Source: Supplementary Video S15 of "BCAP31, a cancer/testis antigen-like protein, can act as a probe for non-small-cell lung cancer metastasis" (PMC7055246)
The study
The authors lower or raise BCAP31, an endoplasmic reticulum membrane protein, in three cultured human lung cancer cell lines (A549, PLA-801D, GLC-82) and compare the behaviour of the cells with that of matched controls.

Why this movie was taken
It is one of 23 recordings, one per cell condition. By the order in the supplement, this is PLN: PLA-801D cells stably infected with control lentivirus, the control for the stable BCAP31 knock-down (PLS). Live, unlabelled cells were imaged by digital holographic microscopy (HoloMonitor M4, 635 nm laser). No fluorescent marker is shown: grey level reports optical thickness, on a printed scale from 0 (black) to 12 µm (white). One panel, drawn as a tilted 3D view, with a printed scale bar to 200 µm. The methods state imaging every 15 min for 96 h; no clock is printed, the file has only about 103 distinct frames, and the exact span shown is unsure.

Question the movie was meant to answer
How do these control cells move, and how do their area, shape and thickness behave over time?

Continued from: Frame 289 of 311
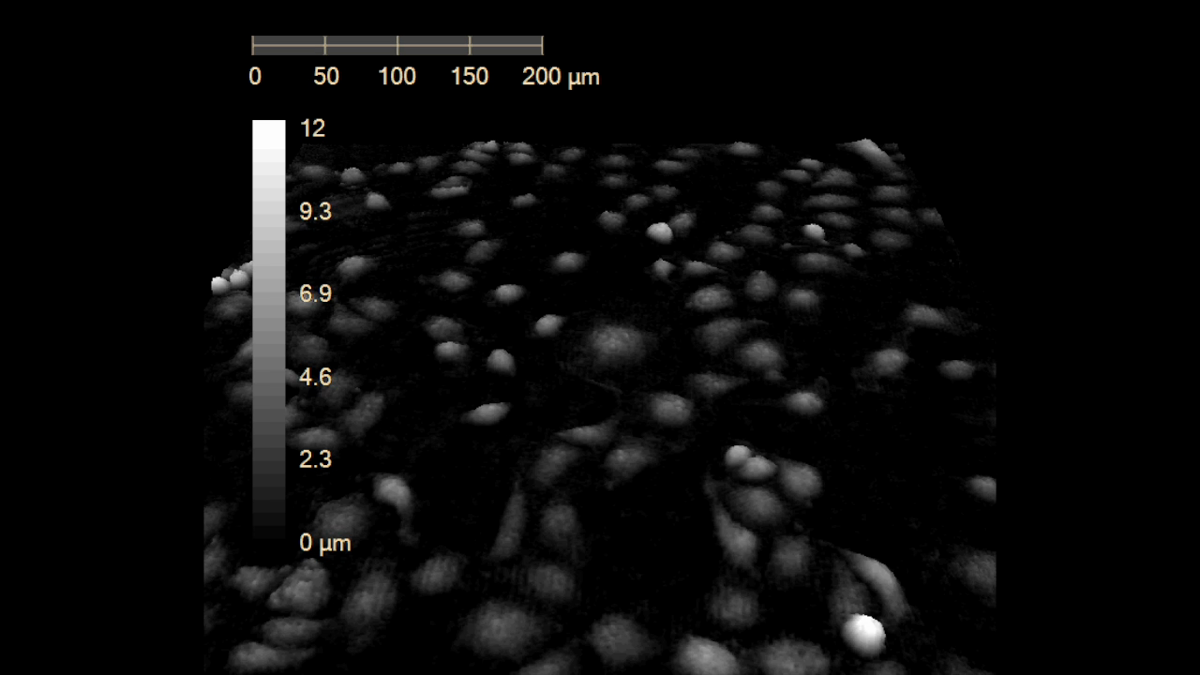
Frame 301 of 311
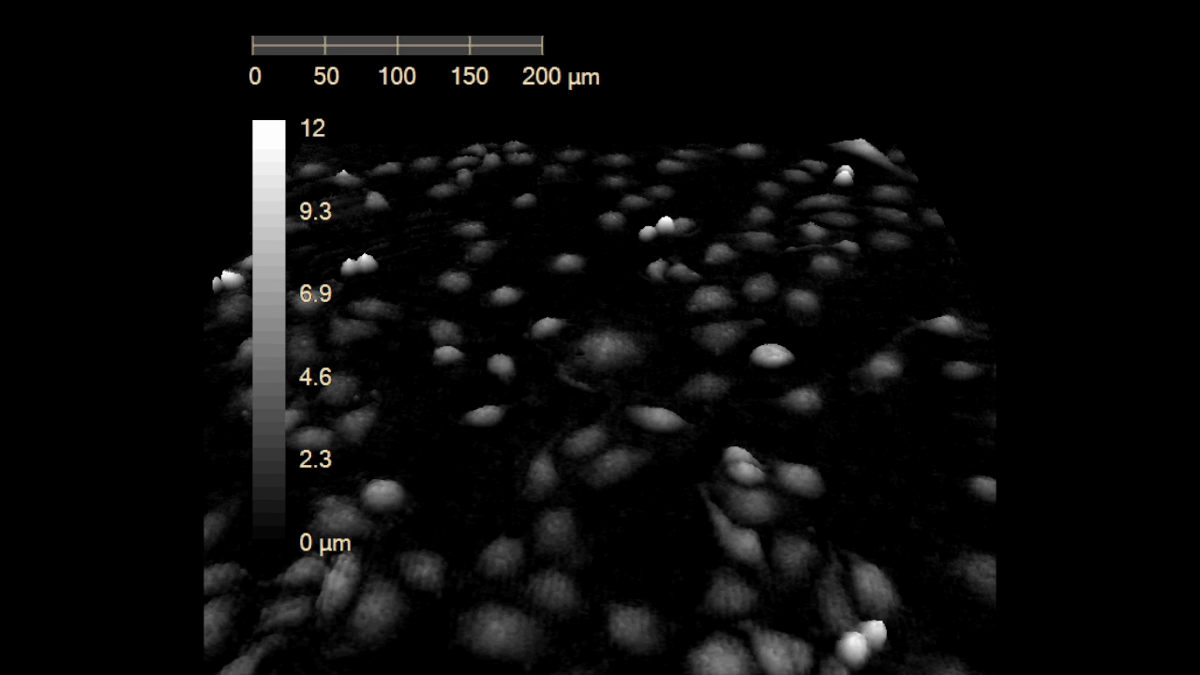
Four cells complete mitosis in scattered parts of the culture, so division continues as the dish grows more crowded. The near-edge sphere splits first into two touching, thick bodies, confirming mitotic entry. A bright far-field sphere stays whole longer, then divides, while two other distant cells go from low profiles to spheres and split, probably each following its own cell cycle. The lobed cell's thick product at last loses height, from about 9 to 5 µm, and spreads. The second product and the small fragment keep their places, and a thin strand now visibly joins those two, perhaps an unsevered bridge. Intact products that respread, though late, favour a multipolar or uneven division over apoptosis. A mid-field dome abruptly thickens late on; this could be mitotic entry, but it has not divided.

The crescent cell draws in its curved tail and becomes a compact oval, supporting slow rear adhesion release followed by contraction. The spindle with the long process also shortens, so its polarity was temporary. In the chain, the crawling wedge keeps its forward taper, consistent with a persistent front anchorage, and the leading pair presses closer. Beside the new near-edge daughters, the bent cell shortens and broadens, probably as traction or crowding eases.

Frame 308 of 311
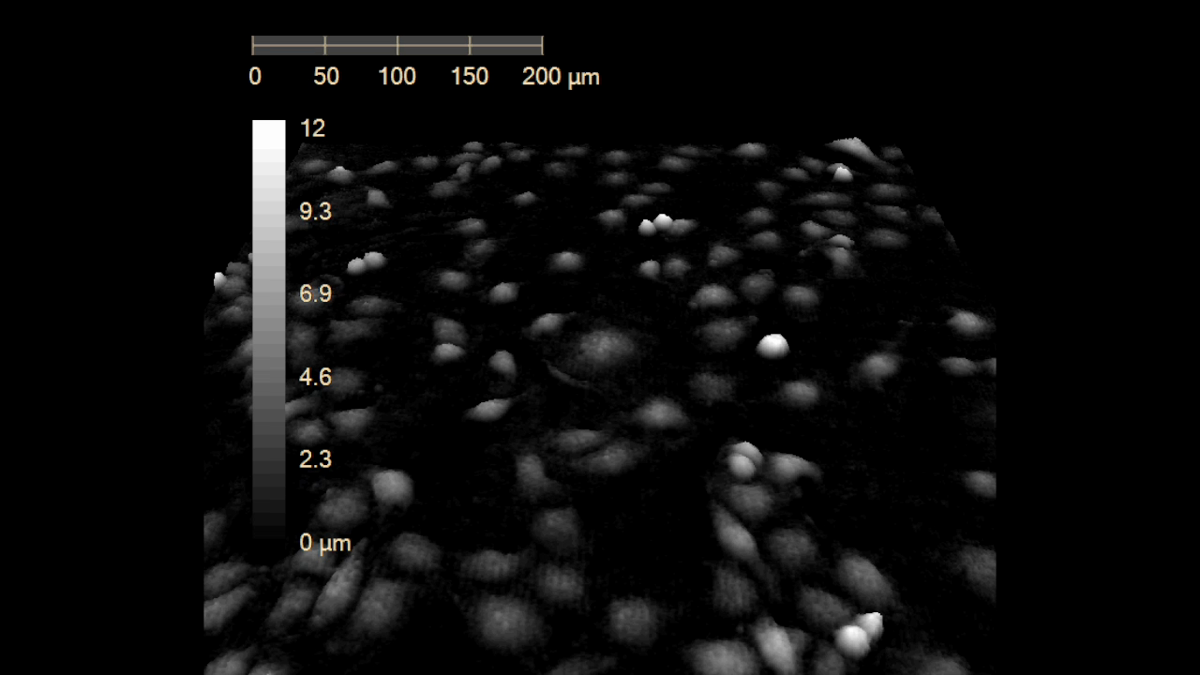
The crawling wedge pulls its body forward and the mid-field dome goes on toward mitosis. In the wedge, the thick body slides up into its former front, the long forward taper is taken up, and a thin tail now trails toward the near edge. This supports the taper having been an anchored leading protrusion, with actomyosin contraction then carrying the body along it. At the side, a tapered cell draws in its long process and moves off the opposite way, leaving only a faint trace, probably retraction-fibre material.

The mid-field dome narrows to a sphere near 12 µm, which strengthens the mitotic reading, though it has not divided. The near-edge daughters stay thick and touching. In the far field, one new pair drops from near 12 to about 8 µm, an early sign of respreading, while another pair stays near the top of the scale, so pairs of similar age already differ.

The leading pair pivots and tightens, and its rounded outer neighbour draws out a hooked taper toward bare substrate. That cell has repolarised without dividing, so its earlier rounding was contractile.

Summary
These PLA-801D control cells alternate between spread, crawling interphase and rounded mitosis. Crawling is probably driven by lamella extension, adhesion turnover and actomyosin contraction. The file holds 52 distinct images, each repeated six times: about 13 h at 15 min each. No clock is printed, but the biology favours roughly that span over 96 h. Mitotic spheres usually last one to three images, and mitosis takes about 30 min in A549 and 52 min in HeLa cells (PMC3180452); 96 h would mean nearly 2 h per image.

At frame 1 the culture is sparse, mostly low to moderate domes. I count about 30 divisions, notably by frames 139 (five cells), 217 (five) and 301 (four), and resolvable bodies rise from about 76 to 104. Dividing cells usually reach the 12 µm top of the scale, where height is clipped, split, then thin as the daughters respread. Their scattered positions fit independent cell cycles. Meanwhile contacts form and break, tapers extend and retract, and some rounded cells flatten without dividing. Late on, a wedge-shaped cell crawls front first with a thin tail (frames 241–308). Bare substrate remains at the end.

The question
The movie answers this partly. The cells move mainly by local crawling, pivoting and partner exchange, with no obvious collective direction; part of the early motion (frames 1–7) is field movement. Area and shape fluctuate reversibly: cells flatten, taper and compact (frames 31, 103, 193). Thickness peaks around mitosis, as in the lone cell (frames 97–109). In interphase, median peak thickness falls modestly, from about 5 to about 4 µm, mostly in the first half, which may reflect spreading. Single cells vary, and crowded small cells in the far field could bias this. Tilted perspective prevents true speeds, areas or volumes. Any effect of BCAP31 requires comparison with the knock-down recording.

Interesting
First, daughters respread at different rates. One lagged its twin at frame 157 but matched it by frame 181; the lone side pair stayed near 7 µm from about frame 115 to 205. A far daughter stood near 12 µm over its neighbours until frame 103, then flattened within one image once off them. Access to free substrate could explain that case; adhesion inheritance is an alternative elsewhere. Paxillin and actin reporters with lineage tracking would test this.

Second, a large, low mid-field cell persists almost in place from frame 1 to 308 without a visible division, while others divide. Thin ridges and a faint arc around it (frames 67, 97, 211) suggest a wide, ruffling lamella. It could be polyploid, senescent or slow-cycling. DNA content, FUCCI and senescence staining would distinguish these.

Third, a far-group cell rounded, became lobed and yielded two unequal bodies and a fragment (frames 235–301). Neither larger body broke up, and the thicker one finally spread. Multipolar or uneven division is my favoured reading, with moderate confidence; multipolar divisions in other cancer lines usually segregate chromosomes unequally (PMC2289843). H2B and tubulin reporters with a caspase sensor would decide.

